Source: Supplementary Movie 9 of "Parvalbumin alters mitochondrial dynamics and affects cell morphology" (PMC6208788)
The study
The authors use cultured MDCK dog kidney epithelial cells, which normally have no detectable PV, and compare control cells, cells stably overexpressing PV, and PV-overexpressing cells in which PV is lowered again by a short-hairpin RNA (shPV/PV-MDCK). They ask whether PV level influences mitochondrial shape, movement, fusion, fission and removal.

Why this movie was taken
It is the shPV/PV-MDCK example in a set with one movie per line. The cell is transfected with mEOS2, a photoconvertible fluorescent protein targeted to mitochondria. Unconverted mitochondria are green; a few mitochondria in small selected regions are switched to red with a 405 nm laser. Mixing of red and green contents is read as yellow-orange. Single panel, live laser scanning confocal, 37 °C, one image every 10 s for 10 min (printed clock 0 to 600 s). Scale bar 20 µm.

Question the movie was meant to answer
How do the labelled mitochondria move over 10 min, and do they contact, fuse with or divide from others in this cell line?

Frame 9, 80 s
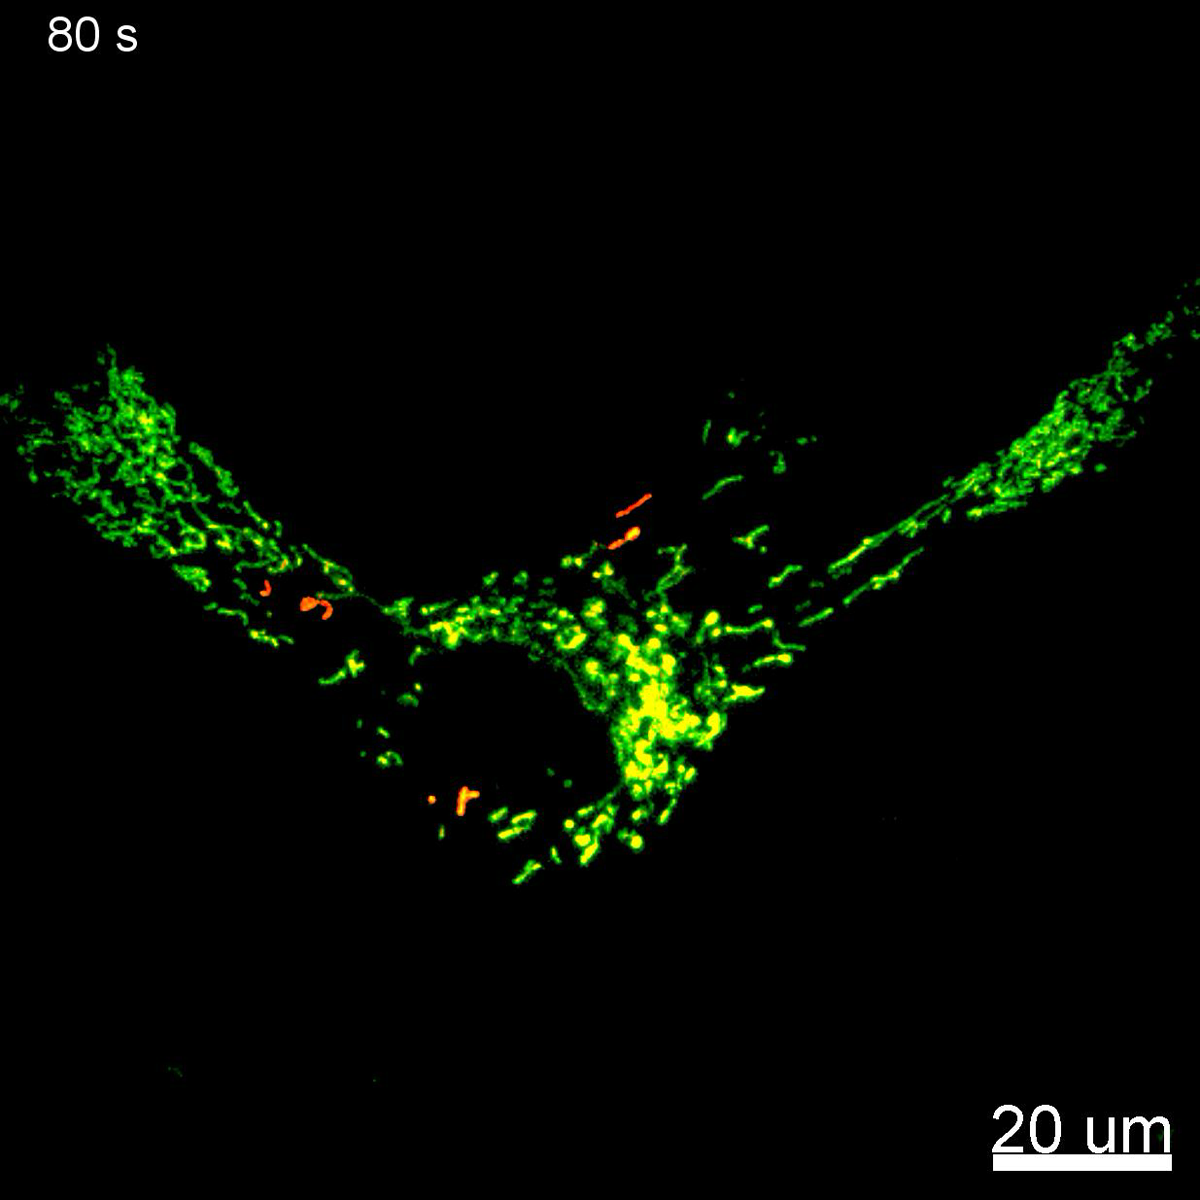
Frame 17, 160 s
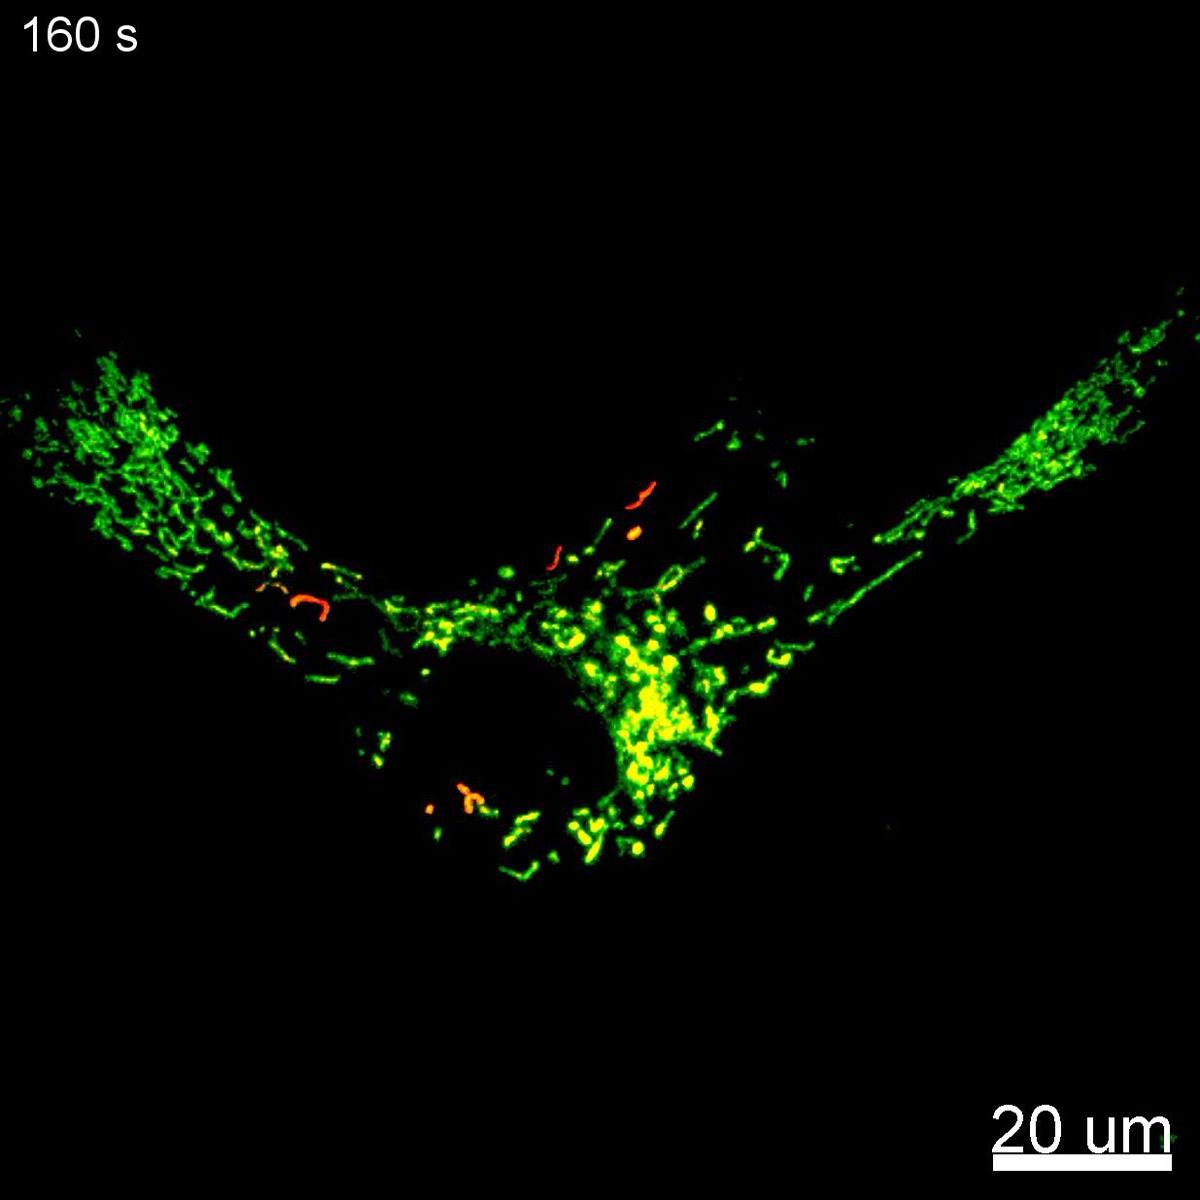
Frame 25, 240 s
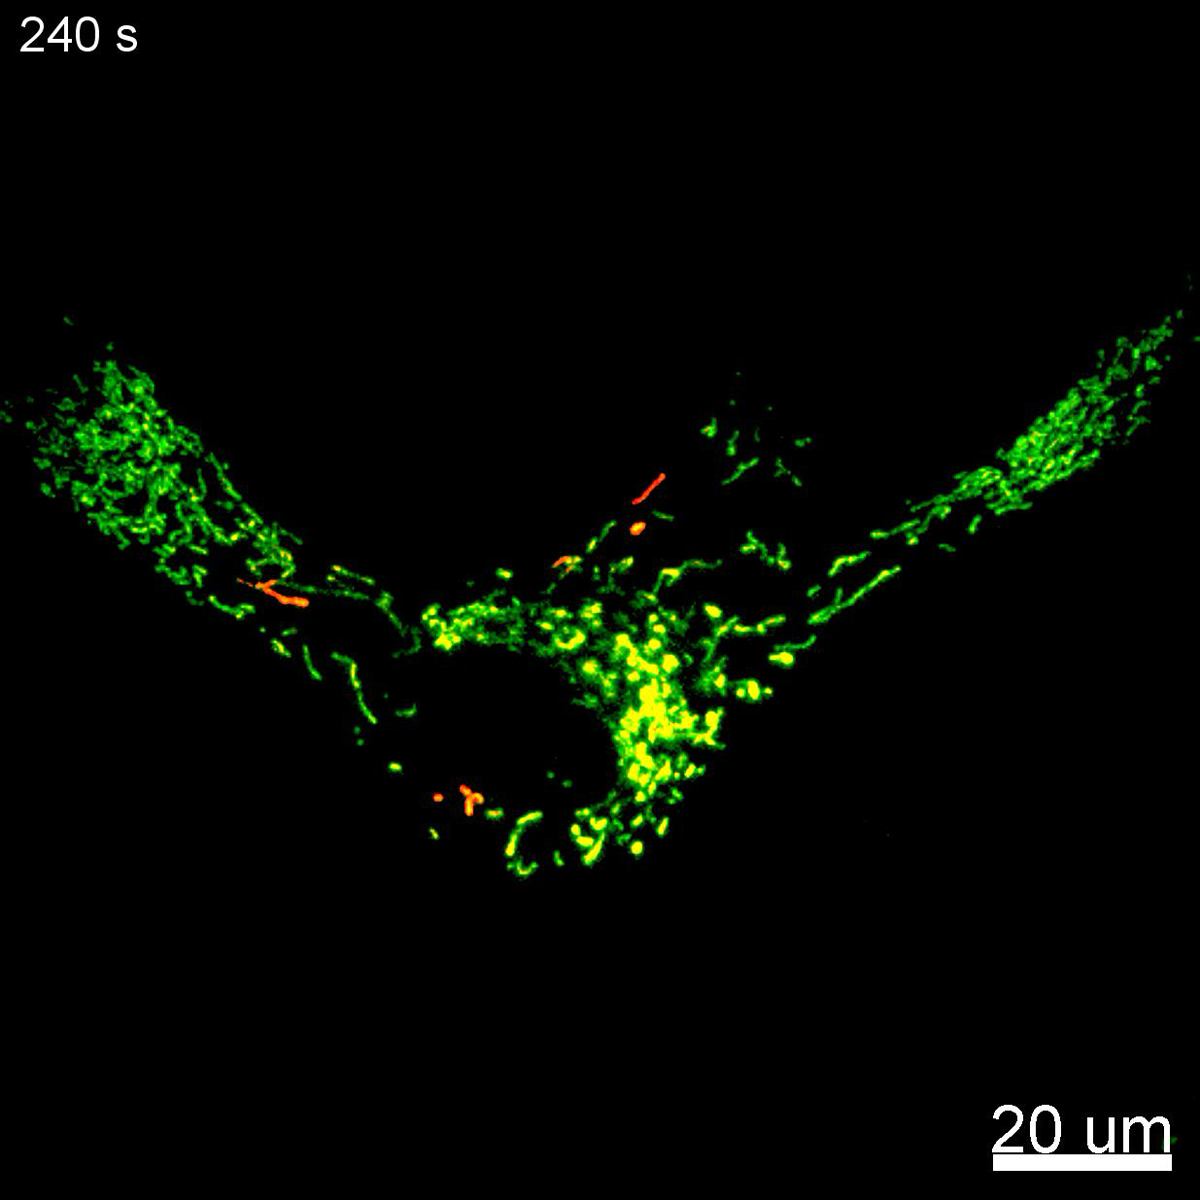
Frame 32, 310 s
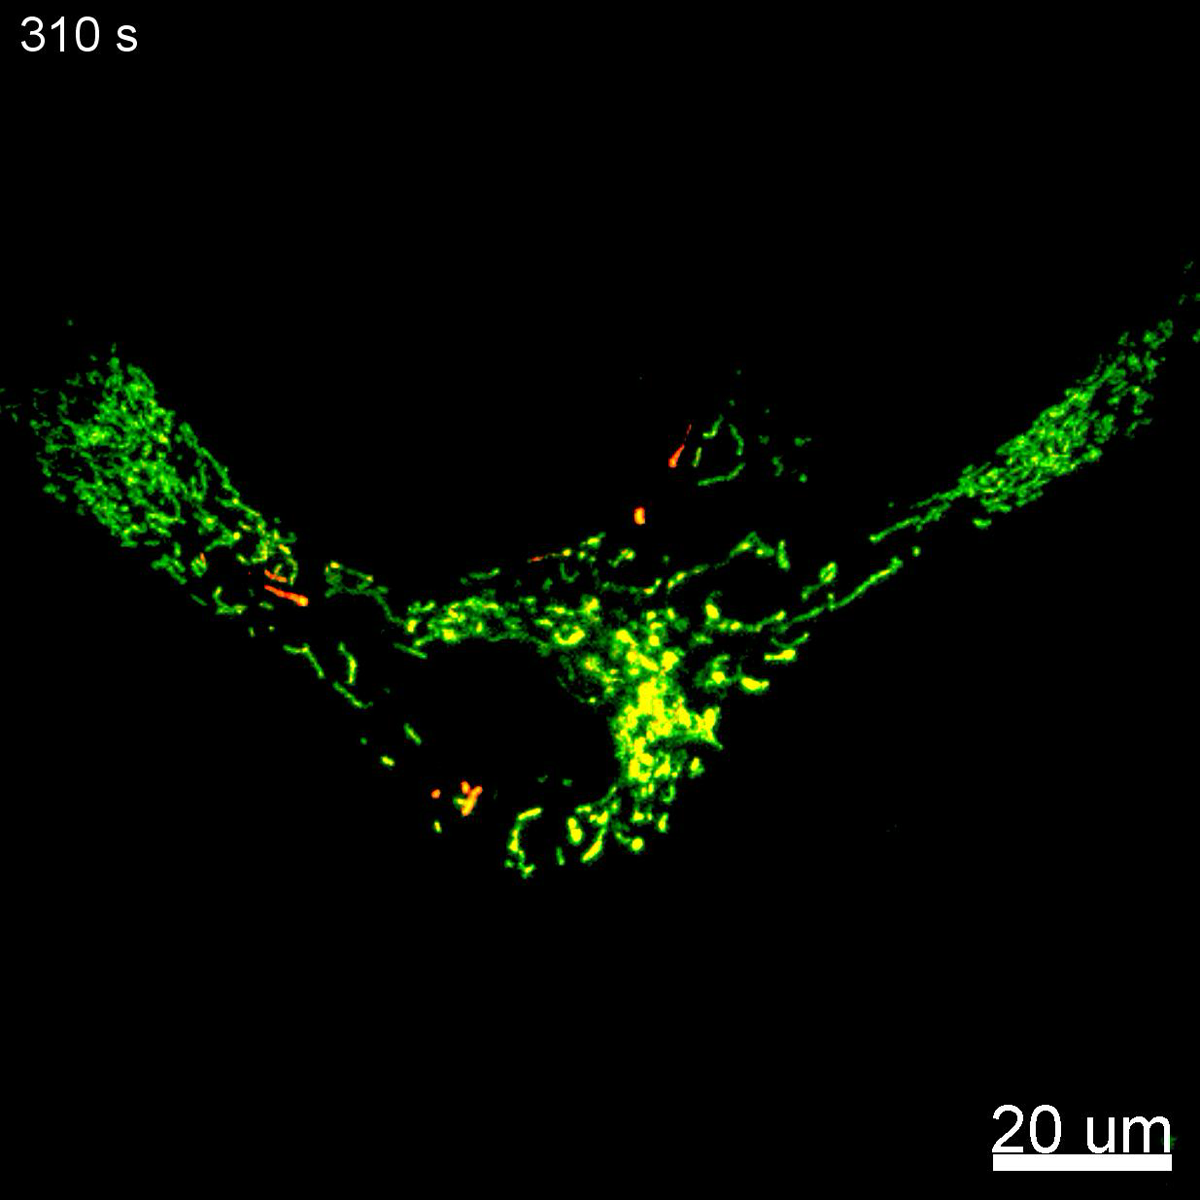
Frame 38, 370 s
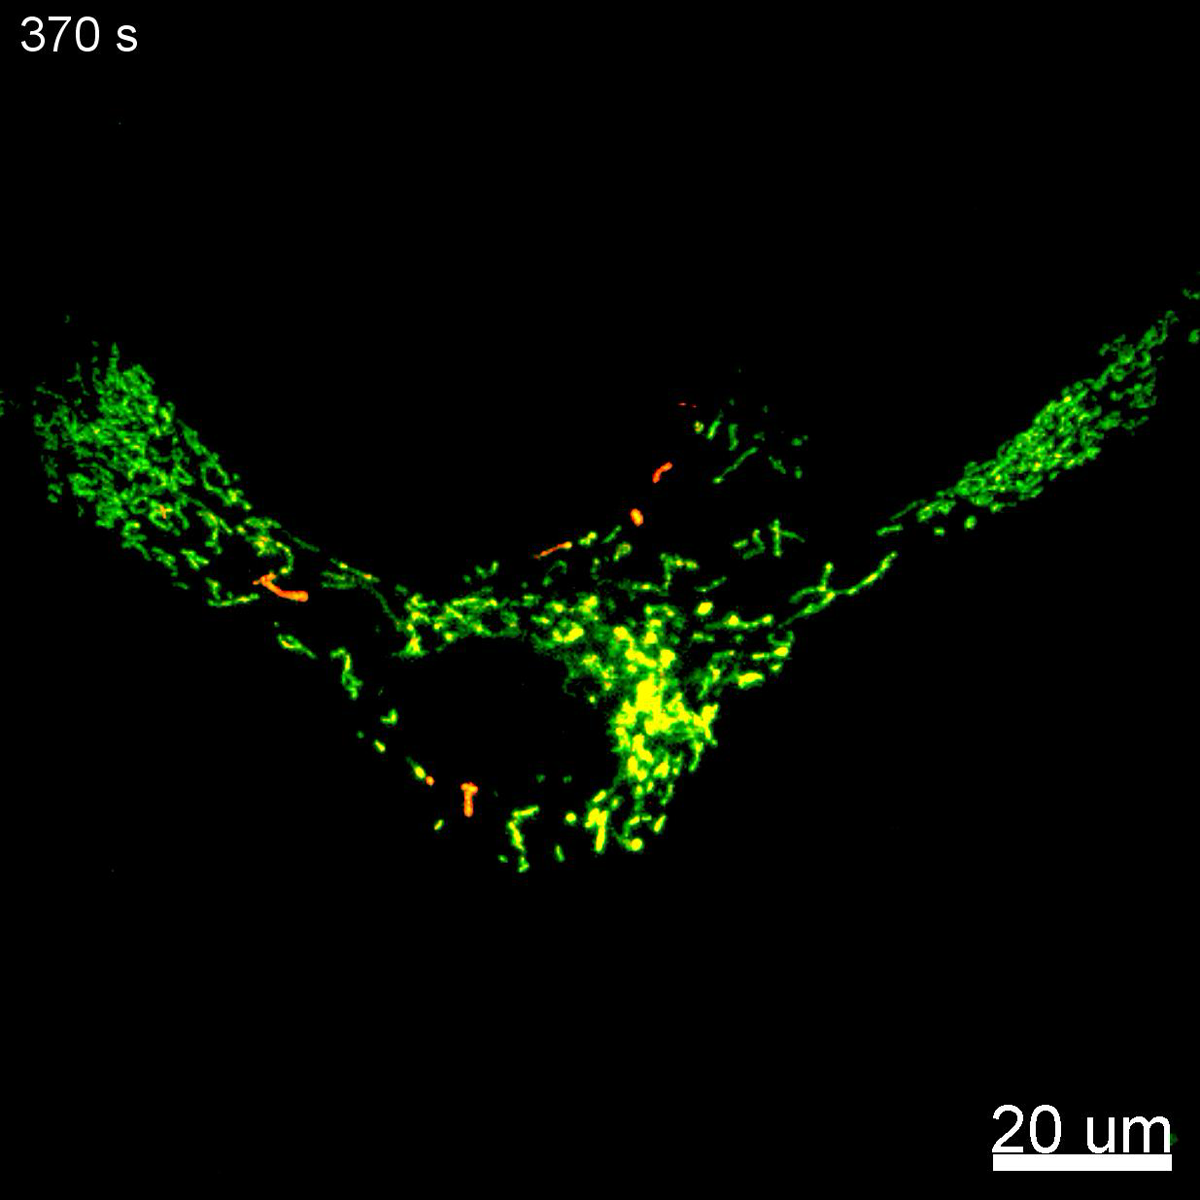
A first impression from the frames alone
In each of two divisions, one sister mitochondrion later gains unconverted protein while the other stays solitary. Seen: the bulb/tail mitochondrion divides at 80–90 s. The tail fragment travels, meets partners and becomes a thick, strongly mixed body from about 450–470 s, while the bulb keeps its two-form balance to 600 s despite several contacts. The outer rod sheds its tip at about 330 s. The rear becomes evenly mixed by 500 s, while the tip stays almost purely converted and alone. Established: in other mammalian cells, fission can give daughters with different membrane potential, and the depolarized daughter tends not to re-fuse. Inference: these two pairs may show the same asymmetry. The simpler alternative is that the tip had no partner in reach and the bulb is anchored. Two pairs cannot show a rule.

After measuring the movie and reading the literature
Sister mitochondria with unequal fusion after dividing
In two of two followed mitochondrial divisions in one kidney cell, one half later mixed with other mitochondria and the other did not, and the half that mixed in the first pair also touched neighbours far more often, so no inherited difference is needed to explain it.

What cannot be tested comes first: these files hold no membrane-potential signal, and only two sister pairs in one cell were followed. The cause of any difference is therefore untested.

The events are real. In the upper converted region a mitochondrion with a round end splits between frames 9 and 10 into a bulb and a thin tail. The rod beside it draws out a thin end from frame 31 and is separate from this tip by frame 34.

In 2 of 2 pairs the fates differ. The bulb's unconverted fraction stays flat for 510 s (0.356, 0.353, 0.350), as does its summed green (21121 to 21222). The tail climbs from 0.23 to 0.44 and takes in a thin green tube near frames 45-48. The rod stays near 0.26 until a green mitochondrion attaches at frame 45, then holds at 0.37 with its green about doubled; this is the positive control for the bulb. The tip stays at 0.14-0.20.

A cleaner contact count explains much of this. The tail lies within 0.25 µm of a separate green neighbour in 20 of 26 frames, the bulb in 2 of 48, the tip in 0 of 28. The tip's solitude therefore says nothing about its ability to fuse. The paper reports 0.51 contacts but 0.11 fusions per mitochondrion per minute in this line. At that rate exactly one of two independent sisters fuses in 48% of pairs, and both pairs are unequal about 23% of the time, before allowing for choosing pairs after the fact.

Several measurements go against this reading. The rod fused after 0 of 11 contact frames. The bulb gained nothing net through its few contacts and a three-way overlap in frames 46-48, although exchange with the mixed rod there would be nearly invisible. The tip is redder than the rod even at matched bright pixels (0.17 and 0.14 against 0.24-0.29), so display explains its colour only partly. Of two other tracked converted objects, one gained green on joining another piece and one did not.

The source paper prints these events as separate examples: Fig. 5I is the rod shedding its tip and Fig. 5G the same rod fusing beside the bulb. Fig. 6 shows other cells. The passages read do not compare sisters. Fission followed by fusion is already counted in PMC3359327; the depolarised-daughter paper could not be opened. What remains is two histories in one cell, expected and of low interest.

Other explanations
1. A less fusion-competent (for example depolarised) daughter, about 12%. For: the bulb is round, stays near one spot and gains nothing net in 510 s, including the overlap with a green partner that did fuse with the rod. Against: no potential dye; n=2; the unmixed piece is the fat one in pair 1 and the thin one in pair 2; the tip had no contact. Untested, not refuted.
2. Projection overlap read as mixing, about 5% for the final states. For: tail f swings 0.30-0.41 in fr 20-37 while touching neighbours. Against: final colour persists >100 s in tail and rod, and the rod's G stays about doubled.
3. Display or clipping, about 3%. For: dim pixels look redder in this file; at R 60-180 tip and rod start equal (0.190 and 0.172-0.190). Against: at R 180-256 the tip is still redder, and this does not make the rod or tail gain green. My earlier view that display explains the tip's purity holds only in part.
4. Photodamage by the 405 nm pulse: no test possible; rod and tail fused after conversion.

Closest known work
PMC3359327 (opened) is the nearest: HeLa and MEF cells, sequences of fission then fusion (0.41 of sequences in HeLa), fission then fission (0.18) and others. Same: fission followed by fusion is common. Differs: no photoconverted sister pair with content tracked as here. Left as new: only two worked sister histories in one MDCK cell.
PMC6208788 (source, opened): same rod events in Fig. 5, no sister comparison found.
PMC2234339, Twig 2008: could not be opened; PMC3359327 summarises it as reporting altered potential in daughters and enhanced autophagy of depolarised ones.
PMC4798454 (listing only, not opened): fusion-fission cycle in neurons.

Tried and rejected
First tracker swapped bulb onto rod and lost the tip; those values are discarded for a check. The first contact measure could count an object's own green-leaning rim, so it was replaced by a check. Rod's distal end before fission: no consistent colour gradient in fr 24-30. Other converted objects: I had used the large left mitochondrion as an example of staying unmixed; that was wrong. It rises from f 0.23 to 0.30-0.32 at fr 20-27, as it joins another, more orange converted piece at fr 21-22, and its G goes from 27452 to 47930. Only the lower Y-shaped object (1 of 2 tracked) shows no green gain (0.39 to 0.33); the lower dot could not be tracked. Whether these are sisters is unknown. Control and PV movies gave no pair I could follow.

